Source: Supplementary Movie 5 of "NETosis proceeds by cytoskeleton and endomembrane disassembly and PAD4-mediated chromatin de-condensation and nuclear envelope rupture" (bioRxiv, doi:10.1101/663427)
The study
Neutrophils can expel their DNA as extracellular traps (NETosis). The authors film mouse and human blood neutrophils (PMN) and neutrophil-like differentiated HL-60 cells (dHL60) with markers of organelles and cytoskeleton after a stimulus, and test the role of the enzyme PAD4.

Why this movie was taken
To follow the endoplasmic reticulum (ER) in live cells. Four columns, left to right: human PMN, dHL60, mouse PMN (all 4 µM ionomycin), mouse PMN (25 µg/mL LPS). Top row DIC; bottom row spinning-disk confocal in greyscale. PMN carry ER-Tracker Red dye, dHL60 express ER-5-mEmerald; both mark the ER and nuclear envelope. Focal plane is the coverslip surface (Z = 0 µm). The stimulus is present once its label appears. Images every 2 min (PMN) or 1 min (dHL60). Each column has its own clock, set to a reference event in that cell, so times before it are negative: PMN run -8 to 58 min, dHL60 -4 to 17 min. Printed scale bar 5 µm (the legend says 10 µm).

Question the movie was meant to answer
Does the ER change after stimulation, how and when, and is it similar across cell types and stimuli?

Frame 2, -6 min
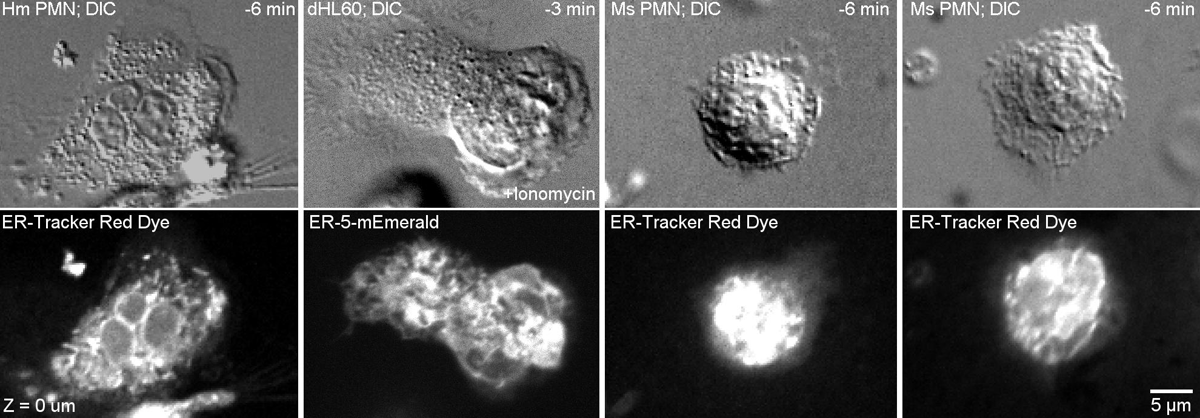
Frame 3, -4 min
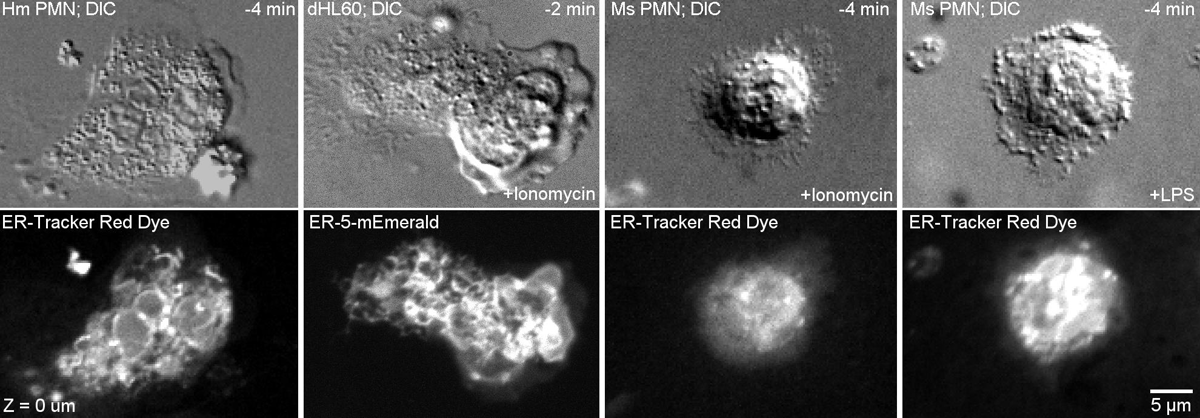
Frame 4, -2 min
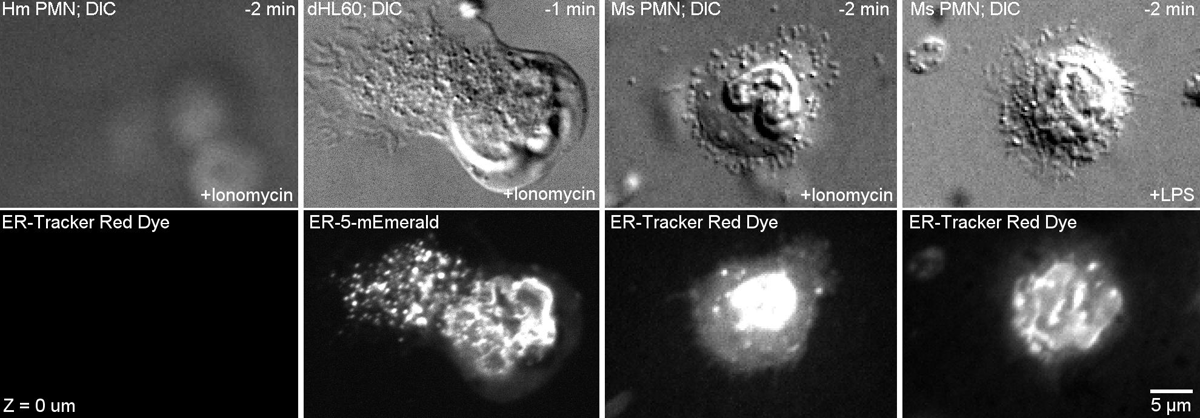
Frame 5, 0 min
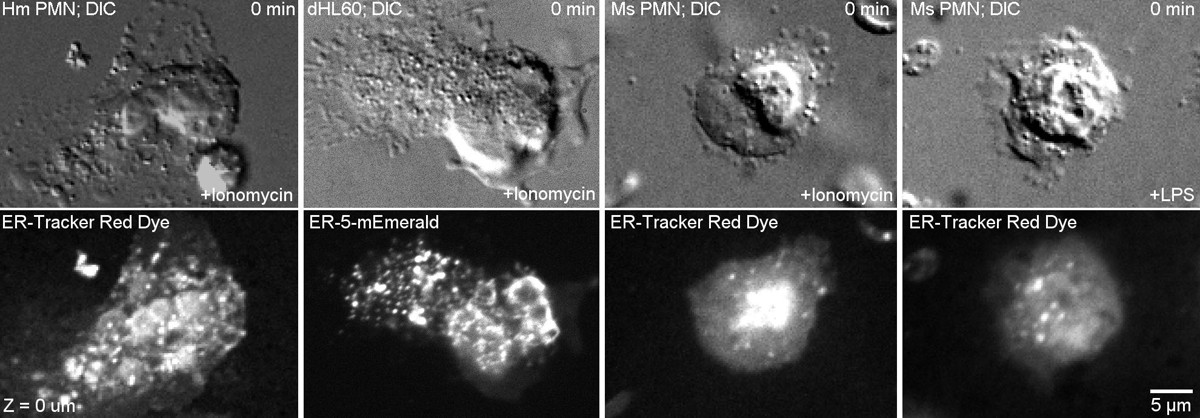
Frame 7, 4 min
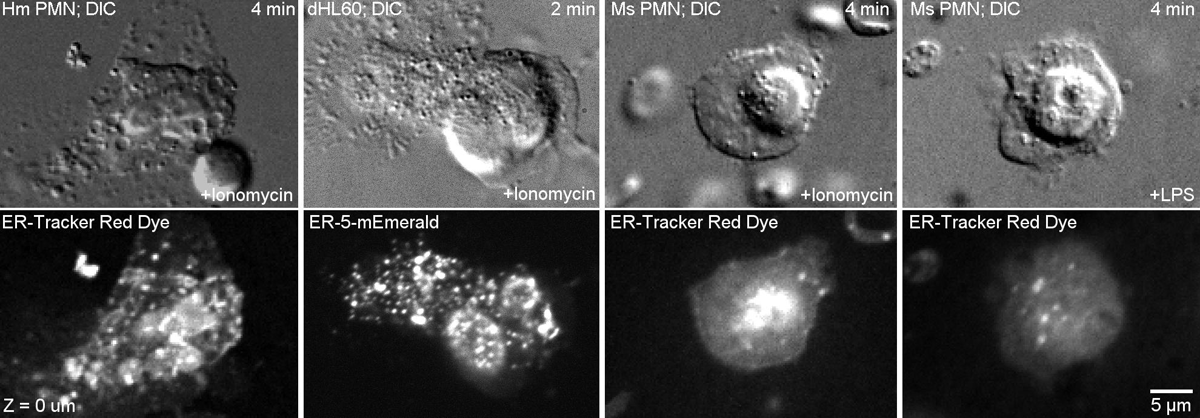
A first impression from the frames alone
ER breakup is spatially ordered: the granular half vesiculates before the nuclear half. Seen: at -1 min ER-5-mEmerald in the granular half is already separate dots, while ER around the nucleus is still a joined, coarse mesh. The nuclear half becomes dotted over about the next 1-3 min. A purely global calcium load should act everywhere at once. The order suggests a local trigger, or regional differences in tubule/sheet balance, lamina anchoring or microtubule support. Inference: a fission wave could travel from thin peripheral tubules toward the nuclear envelope, with lamina-anchored membrane resisting longest.

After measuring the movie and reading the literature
Outer ER breaks up before nucleus-associated ER
In one filmed neutrophil-like cell (1 of 1 in which it could be timed) the endoplasmic reticulum away from the nucleus breaks into dots within one minute while membrane in the nuclear half lags by about 1 to 4 minutes, mostly as expected because the source paper already shows that the nuclear envelope outlasts the ER network.

What could not be tested comes first. The cell carries no nuclear-envelope, DNA or calcium marker, was shown in one plane once a minute, and is the only one of its kind: 1 of 1 cell, and 0 of 4 other movies can time the order in the same plane.

The observation itself is real. The ER is a joined net at -2 min. At -1 min the granular half is separate dots and the nuclear half still a coarse mesh. The largest connected piece falls from 0.70 to 0.18 in the granular half but only from 0.94 to 0.79 in the nuclear half. Lateral blurring of the dots does not recreate the mesh and drift is about a pixel; true overlap in depth is not excluded.

The interpretation is partly supported. With the lobes masked out, the granular area changes at -1 min in 9 of 9 settings. The rest of the nuclear half changes at 0 min in 7 of 9 but at -1 min in 2 of 9. The large lobe follows at +2 to +3 min. Most of the long delay therefore sits on the nuclear lobes, which stay largely joined even at +4 min, so the statement that the whole nuclear half becomes dotted within 1 to 3 minutes is too broad. The plain reading (about 65%, inferred) is that free ER breaks first and nuclear envelope resists. A second dHL60 fits weakly: detached dots beside a smooth envelope, with noisy counts. A mouse cell looks alike later on.

A lag of about one frame in non-lobe membrane remains. It could mean an outside-in order in ER proper, or masks that miss moving envelope. No travelling front is resolved. Inward microtubule loss has overlapping timing across cells, but the printed example still has microtubules at 0 min, when this cell's outer ER is already broken. A local calcium trigger is untested, and a global rise need not break all membrane at once.

The source paper covers most of this. Figure 2F prints this cell half-dotted at -1 min, the text says the network vesiculates while the envelope stays intact, Figure 8 draws it, and Figure 2J times ER vesiculation at 0.8 min against outer-membrane rupture at 28 min. Elsewhere, ionomycin-evoked ER fission is known in neurons. New, at most, is the one-frame lag in one cell. It is a modest lead, and the finding scores low.

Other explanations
1) Outside-in order within ER proper (tubules or distal ER first): about 18%. For: non-lobe lag of about one frame, 7 of 9 settings. Against: 2 of 9 show no lag; the granular half flips in one interval, so no front is resolved; 1 cell.
2) Thickness/defocus hiding breaks in the thicker half: about 12%. Against: lateral blur or haze does not reproduce it. Not excluded: true 3D overlap, which needs a z-stack.
3) Inward microtubule loss removing support from outer ER first: about 5%. For: paper reports plus-end-inward loss ending 0.9 +/- 7.7 min (n=50, Fig 3G), overlapping ER vesiculation 0.8 +/- 1.7 min (n=67, Fig 2J). Against: Fig 3D shows microtubules still present at 0 min, when ER here is already dots; different cells, so not a direct test.
4) Local calcium trigger: untested, no reporter. The premise that a global load must act everywhere at once is unsound, since domains may differ in sensitivity.

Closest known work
Nearest: the source preprint (opened); same cell and the same ER-before-NE order; its published version PMC7132277 was not in the open collection. Nearest other paper opened in passages: PMC2668765, ionomycin or NMDA causes rapid ER fission in neurons, in soma and dendrites, with EM suggesting somatic rough ER may keep connections; not neutrophils, regional order not timed in the passages read. PMC6876568 (passages): reticulon-driven ER fission in Drosophila and COS-7 cells; no neutrophils or ionomycin in the passages read. PMC11384698 (passages): calpain-1 and later NE weakening in NET formation. Subramanian and Meyer 1997, cited by two of these, is a title-only lead, not opened. Left as new: only the roughly one-frame lag of non-lobe membrane in the nuclear half, in 1 cell.

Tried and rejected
Against the reading: 2 of 9 settings show no non-lobe lag; high thresholds lose the intact baseline and at 1.1 the lobes give no useful time course. Blur/haze control did not recreate the nuclear mesh (the haze arm raised the threshold equally, so it was uninformative; only the blur and mix arms count). First Movie 6 count invalid because it included the panel separator; redone, isolated dots still noisy and zero at threshold 35 from -2 to +3 min. Profile along x mixes lobes and ER, and its last band is edge retraction. Human PMN blank at the key frame; microtubule movies have no ER marker. Eight literature searches found no timed outside-in order in neutrophils; weak evidence, as the index is limited.

